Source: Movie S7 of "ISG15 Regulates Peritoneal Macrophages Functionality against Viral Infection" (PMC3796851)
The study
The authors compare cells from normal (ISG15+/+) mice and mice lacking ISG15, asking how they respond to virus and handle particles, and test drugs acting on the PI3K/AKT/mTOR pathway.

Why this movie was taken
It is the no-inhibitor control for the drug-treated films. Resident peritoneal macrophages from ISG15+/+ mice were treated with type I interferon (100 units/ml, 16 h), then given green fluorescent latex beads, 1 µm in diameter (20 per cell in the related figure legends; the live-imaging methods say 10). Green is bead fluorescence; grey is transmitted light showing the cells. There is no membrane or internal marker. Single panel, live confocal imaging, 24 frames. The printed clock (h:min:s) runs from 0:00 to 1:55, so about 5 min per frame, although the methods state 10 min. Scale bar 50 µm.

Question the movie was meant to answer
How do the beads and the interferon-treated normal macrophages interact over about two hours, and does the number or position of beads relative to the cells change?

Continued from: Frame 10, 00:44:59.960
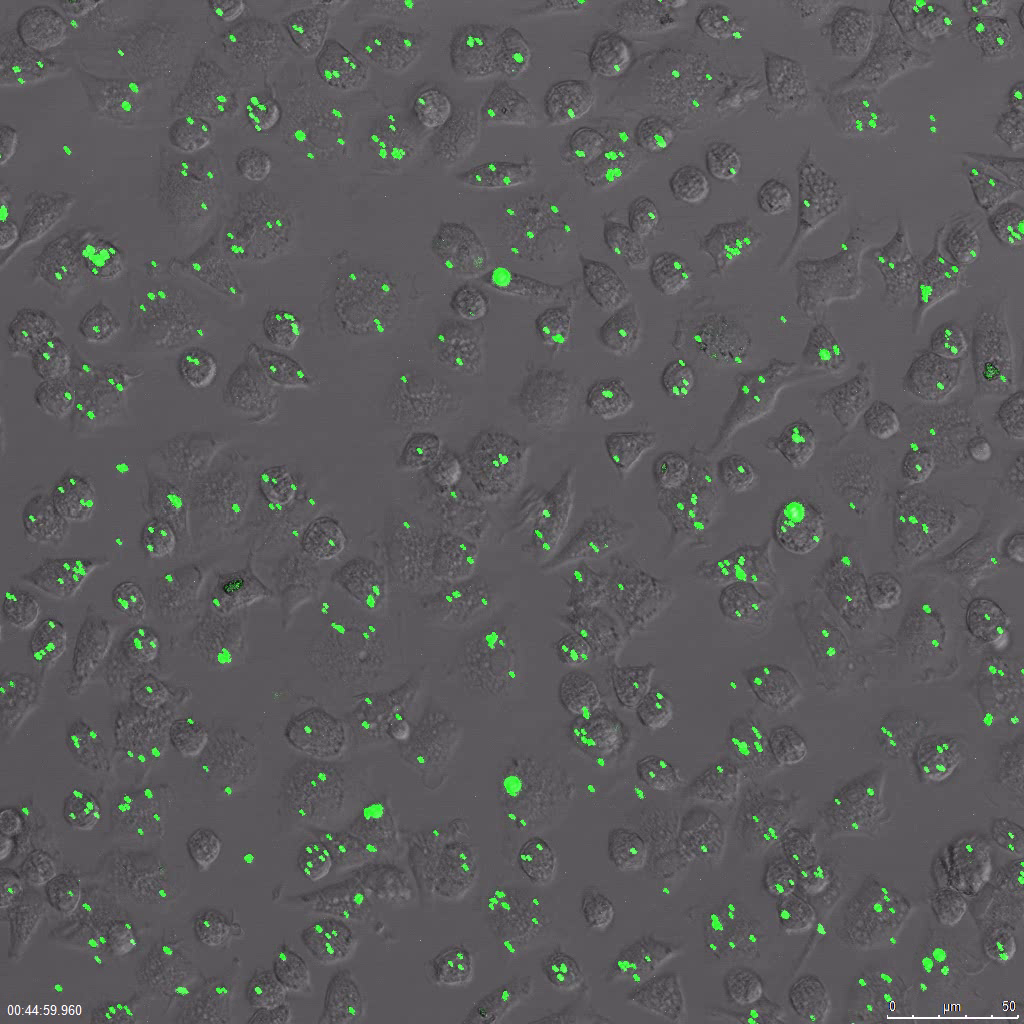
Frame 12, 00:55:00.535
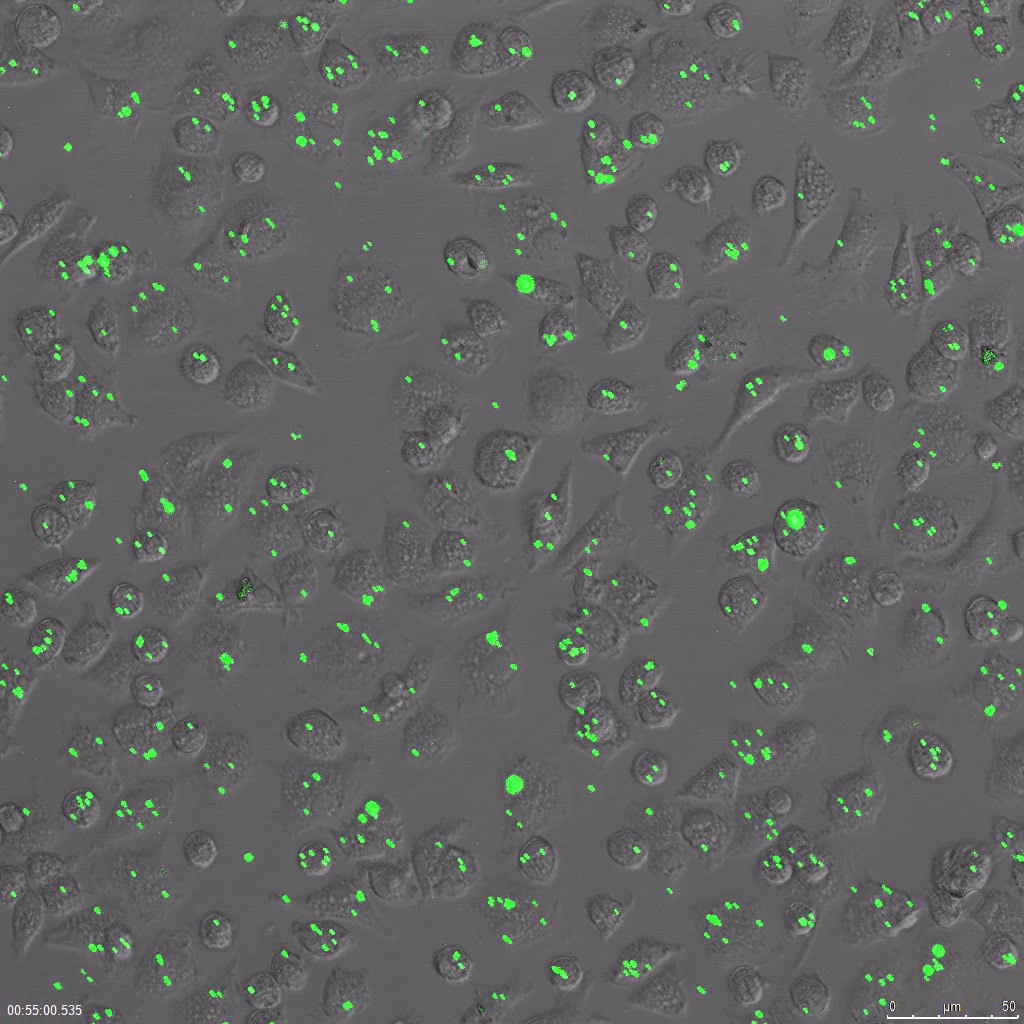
The macrophages are rearranging and spreading around particles they already contact, as expected while actin-rich membrane extends over cargo, with only modest new capture. The cell with the very large fluorescent clump at its rim now has that clump inside a broader outline. Another cell has gone from small and angular to rounded, with its large spot near the centre. Both look like progress toward enclosure, but a clump sitting on top could look the same.

On the thin, elongated cell that had drawn two spots over its body, these spots, about 7 µm apart, have apparently joined into one clump, mostly in the first five minutes, while isolated beads on the substrate stayed put. Surface flow or phagosome traffic could do this.

A loaded rounded cell moved about 9 µm against a flattened neighbour, keeping several beads, but a clump now lies just behind it. The cell may have shed loosely bound beads, or new ones may have landed. One bare cell gained a bead; a few others remain empty.

A lightly loaded flat cell has contracted to a compact, rounded form around a dark cleft that appeared by 0:50. The cleft may be a membrane fold or a vacuole starting to open, so not all the remodelling here concerns beads.

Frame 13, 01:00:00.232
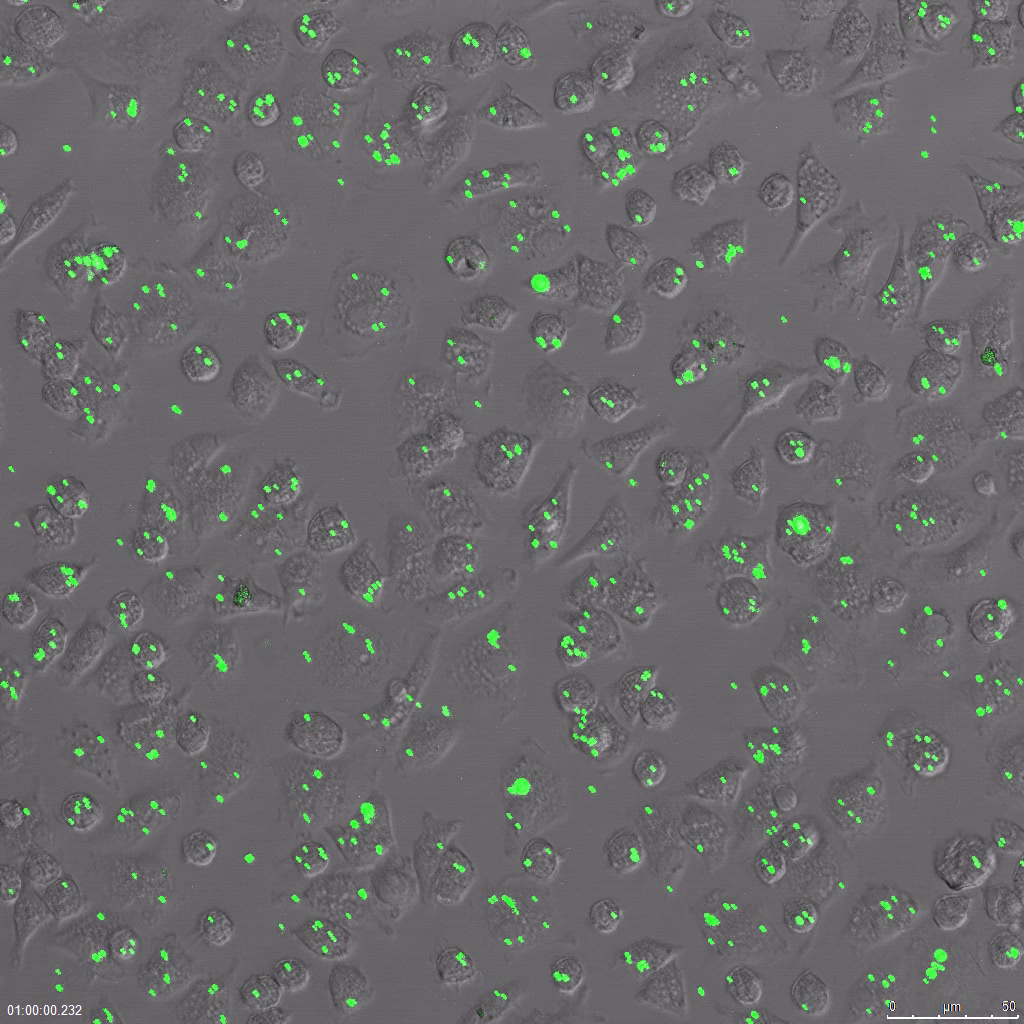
The macrophages keep collecting beads by both motility and new encounters. A loaded rounded cell has crept about 6 µm down to a clump that scarcely moved and now overlaps it, again indicating cell-driven contact rather than drift. Supply also continues: a large rounded cell that held one bead has gained a clump, a thin flat cell has its first visible bead, and new free particles lie nearby.

The cell carrying a very large clump at its end has shifted roughly 6 µm against a neighbour with the clump in tow, so adhesion withstands traction from the moving cell; clearly enclosed it is not. On another flat cell, the body has become more distinct within a ragged, thin fringe, and its bead has moved from the margin over the body, probably through actomyosin contraction or surface flow. At least two bare rounded cells gain nothing despite loaded neighbours, so uptake stays uneven and internalization unresolved.

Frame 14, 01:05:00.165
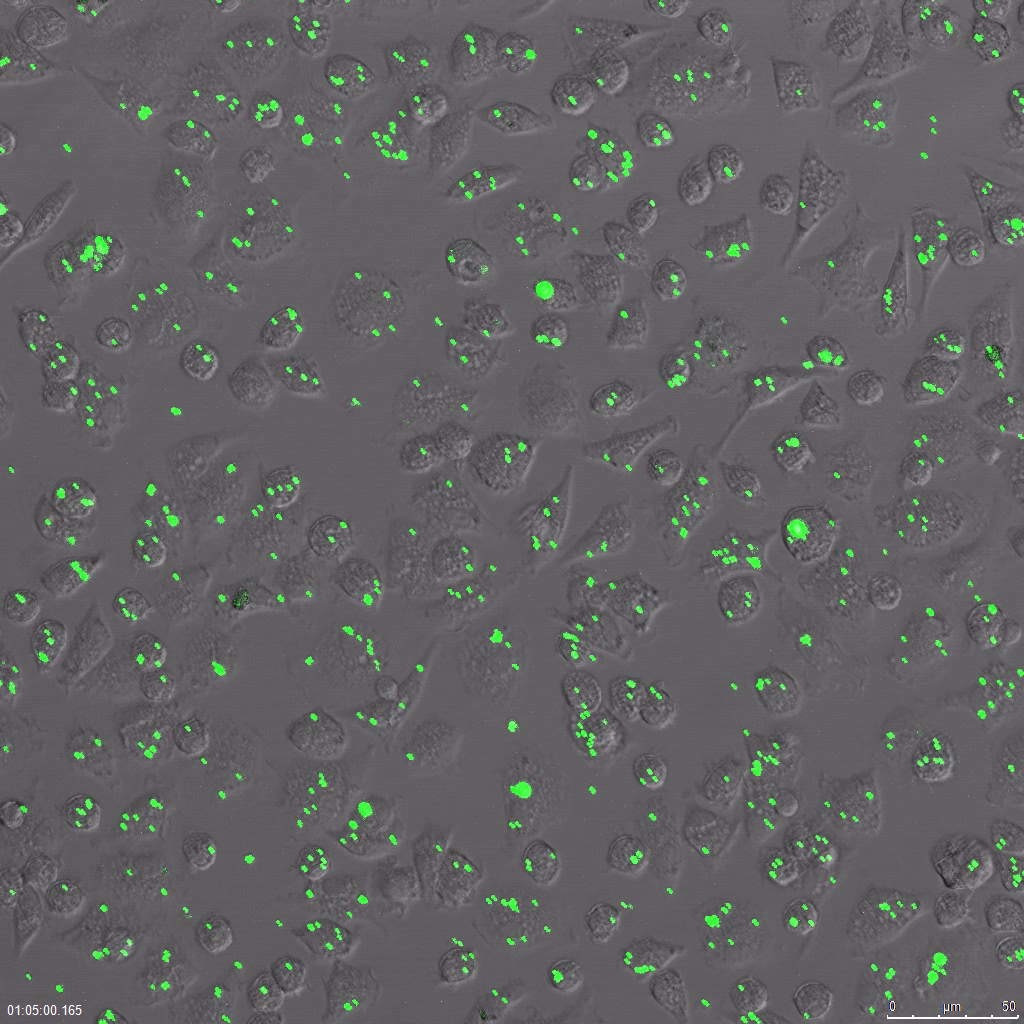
The macrophages are reshaping and moving apart while holding their beads, and new capture is modest. A loaded rounded cell has drawn about 5 µm away from a flat neighbour with its clump in tow, while the neighbour kept its own two spots. Those beads therefore belong to individual cells rather than being stuck between them.

Cell spreading also brings beads in. One cell has broadened into an angular shape, and a bead just outside its edge now sits at its margin, having moved about 5 µm toward the cell's main clump. Free beads nearby stayed put, so actin flow in a thin margin probably pulled it. The spindle cell has extended a tip to a loaded neighbour, where a new clump lies.

Held beads remain mobile: in one rounded cell the main clump went from near the centre to the rim. The cell with the very large clump has spread, leaving it off-centre, so a central position does not reliably indicate enclosure. Several rounded cells remain bare.

In the cell with the dark cleft, the cleft has opened into a round hollow about 9 µm across with a dark, granular body inside. It is probably a large vacuole, perhaps a macropinosome or a phagosome holding unlabelled debris, and no bead has entered it.

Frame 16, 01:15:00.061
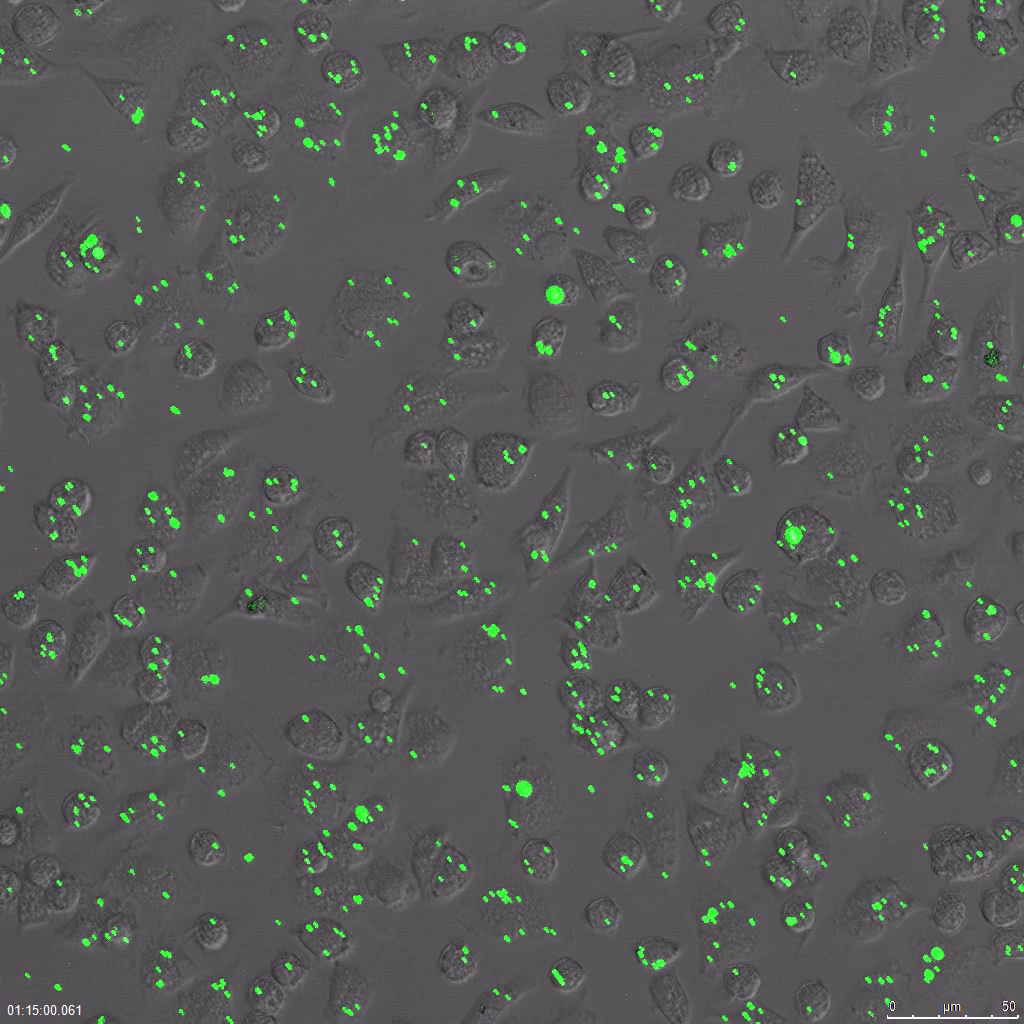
The macrophages keep redistributing beads they already hold. On the thin, flat cell beside the one with the very large clump, where two spots joined earlier, the compact clump separates into several spots within five minutes; as the cell then draws up into an angular shape, most of them regroup over its body while one stays apart. Gathering is therefore reversible, through stretching and contraction of the thin cell or through separate phagosome movements. In cultured macrophages, phagosomes of about 1 µm do move strongly in both directions (PMC5719076), although engulfment is not shown here.

A second clump, on open substrate, shifts about 11 µm toward a thinly spread cell and appears as two smaller spots near that cell's edge, while nearby isolated beads stay put. A fine margin could be pulling it, but no cell process is visible under it, so a freshly settled aggregate rolling and loosening is equally possible.

A heavily loaded flat cell moves nearly 20 µm away from a rounded neighbour, carrying its bead group and becoming more angular; attachment again withstands migration. The smaller cell with a very large clump at its end has rounded up, and the clump now overlaps its body, consistent with attempted engulfment but equally with a clump riding on top. Several rounded cells still remain bare.

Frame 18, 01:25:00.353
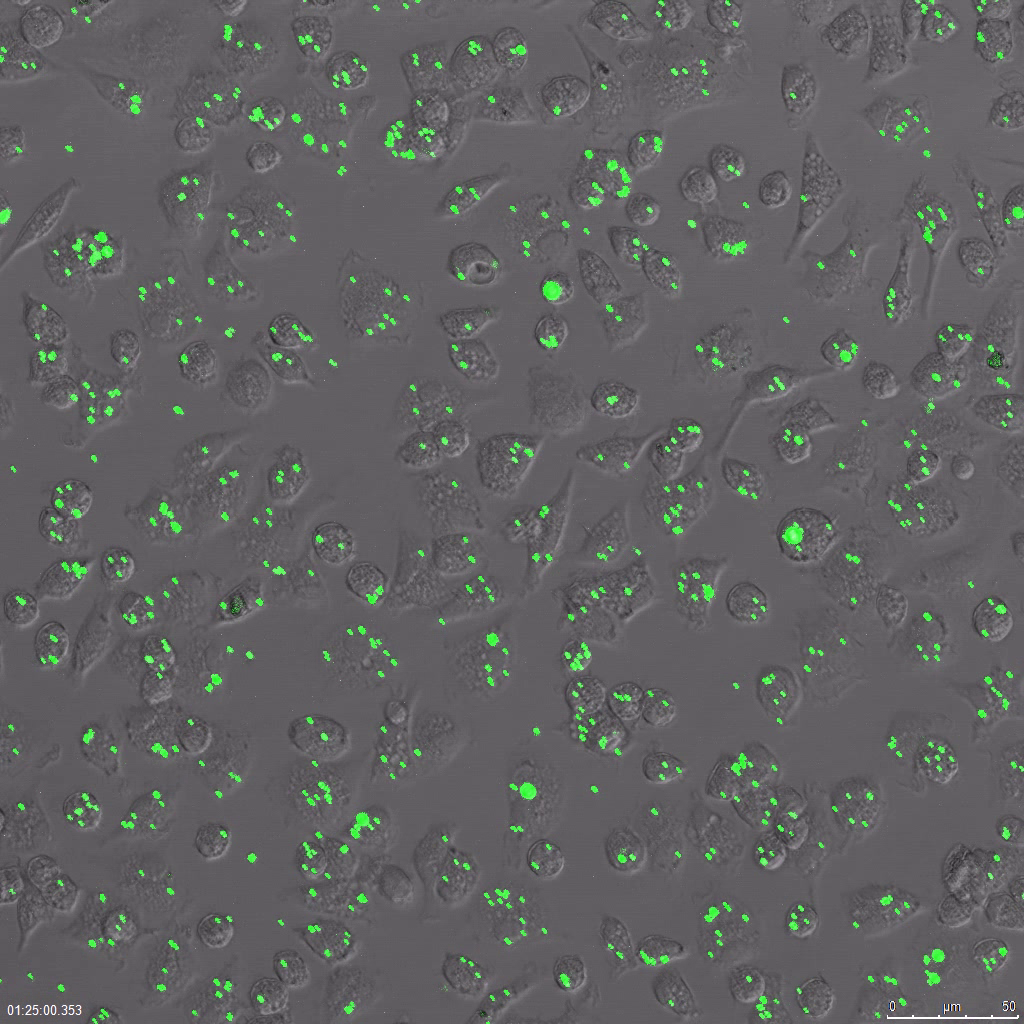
The macrophages are redistributing held beads mainly by moving and changing shape, with a few new captures. One loaded rounded cell leaves a flat neighbour and travels about 24 µm in ten minutes, carrying several beads until it touches another rounded cell. The neighbour keeps its own set, so each cell's cargo separates with it. That speed suggests active actomyosin-driven migration, and the beads withstand it whether bound or engulfed.

Shape matters too. As a narrow cell broadens, two adjacent spots move from about 4 to about 13 µm apart, most of it in the first five minutes; spreading membrane or cytoplasm probably carried them. Conversely, a rounded cell has shifted beside and partly under a bead group, which now curves around its body, again suggesting that cells help make their own contacts.

A bare triangular cell gains one bead at its edge by 1:20 and keeps it, while several rounded cells remain empty. Internalization is still unproven.

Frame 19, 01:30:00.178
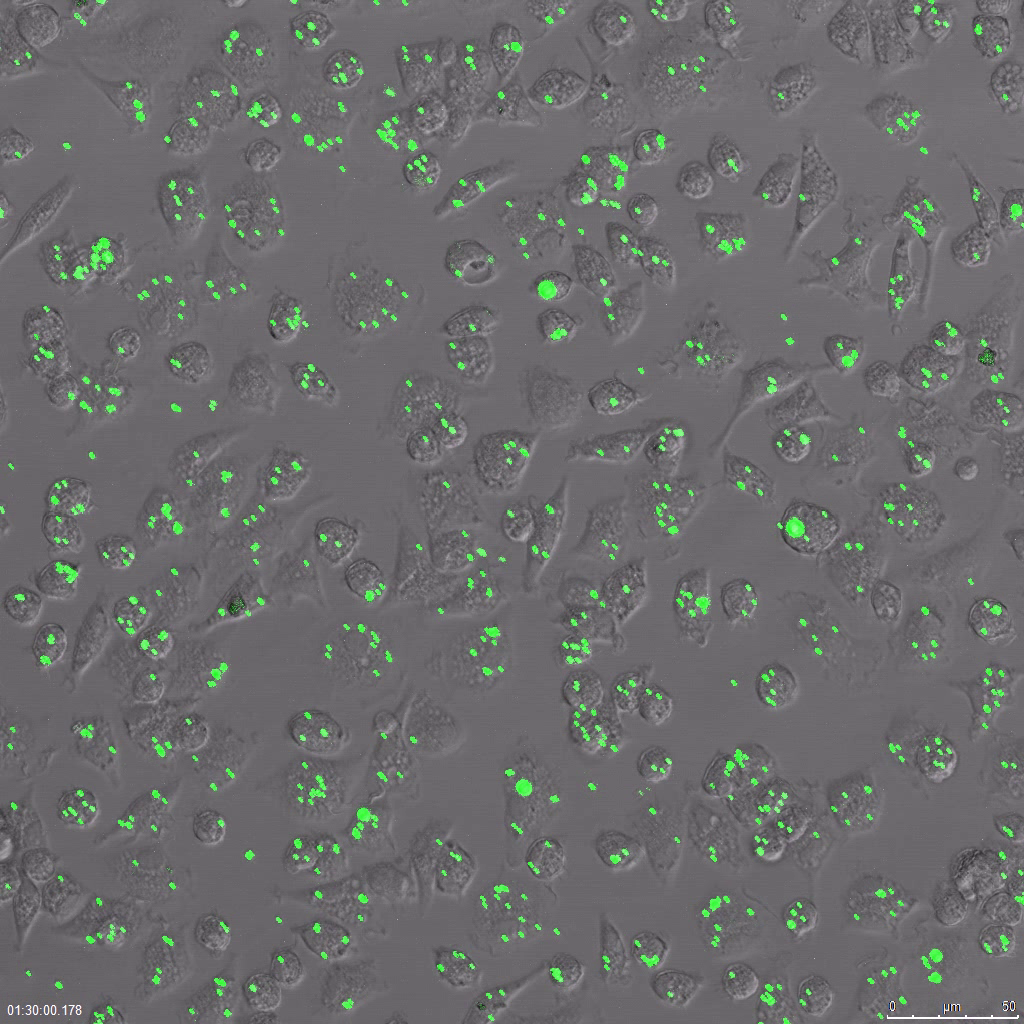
The macrophages are now sorting beads by parting from one another, with only slight new capture. In the crowded upper group, a loaded rounded cell has moved about 12 µm clear of its neighbours, apparently taking several beads while leaving an arc of spots behind. The carried beads withstand this migration; those left lie along the edge of a thin, spread cell, which probably held them all along. So overlap with a bead group does not guarantee capture. A second loaded pair has also separated, each cell keeping beads.

Margins still make new contacts. A flat cell has spread into an angular shape, and a bead formerly just outside now lies over its edge, shifted about 6 µm inward, fitting actin-driven protrusion and rearward surface flow. On the long spindle cell, a short row of beads has drawn into a compact clump as the body thickened. Contraction or phagosome traffic could do this, so internalization remains unproven.

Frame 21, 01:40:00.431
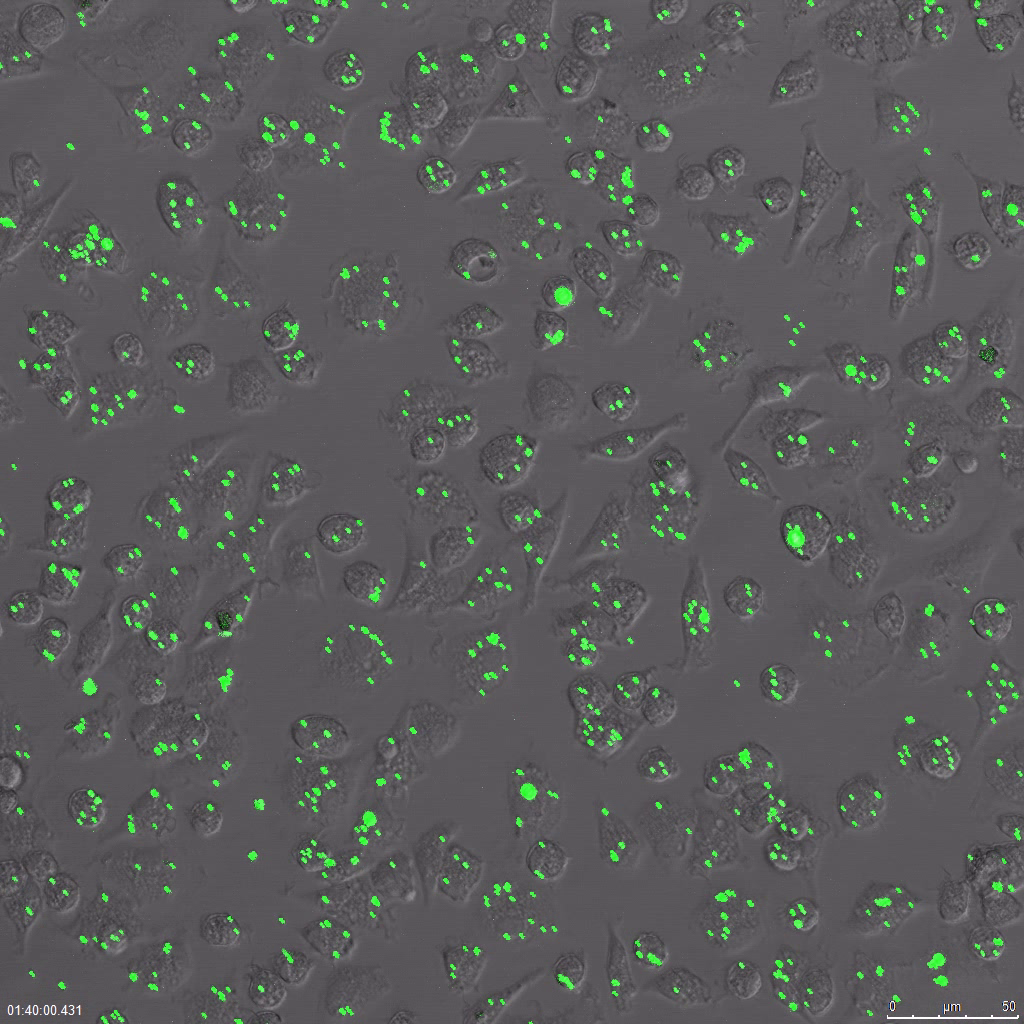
The macrophages are still trading contacts and gaining beads, so the bead supply is not exhausted. A rounded cell that stayed bare through 1:35 edges toward a loaded neighbour and by 1:40 has several beads over it, some where that neighbour's group had been spreading. They may have passed across at the contact, or a thin margin of the loaded cell may overlap it. Its earlier lack of beads therefore need not mean it cannot bind them.

Another loaded rounded cell leaves an elongated neighbour and creeps about 10 µm onto a bead group over a thin cell, while a third stretches into a spindle with its clump in tow. In one cell with a very large clump, the clump has gone from the rim to over the body as the cell rounded, consistent with enclosure or simply with riding on top. New aggregates on open substrate, one of them large, suggest continued settling, and internalization remains unproven.

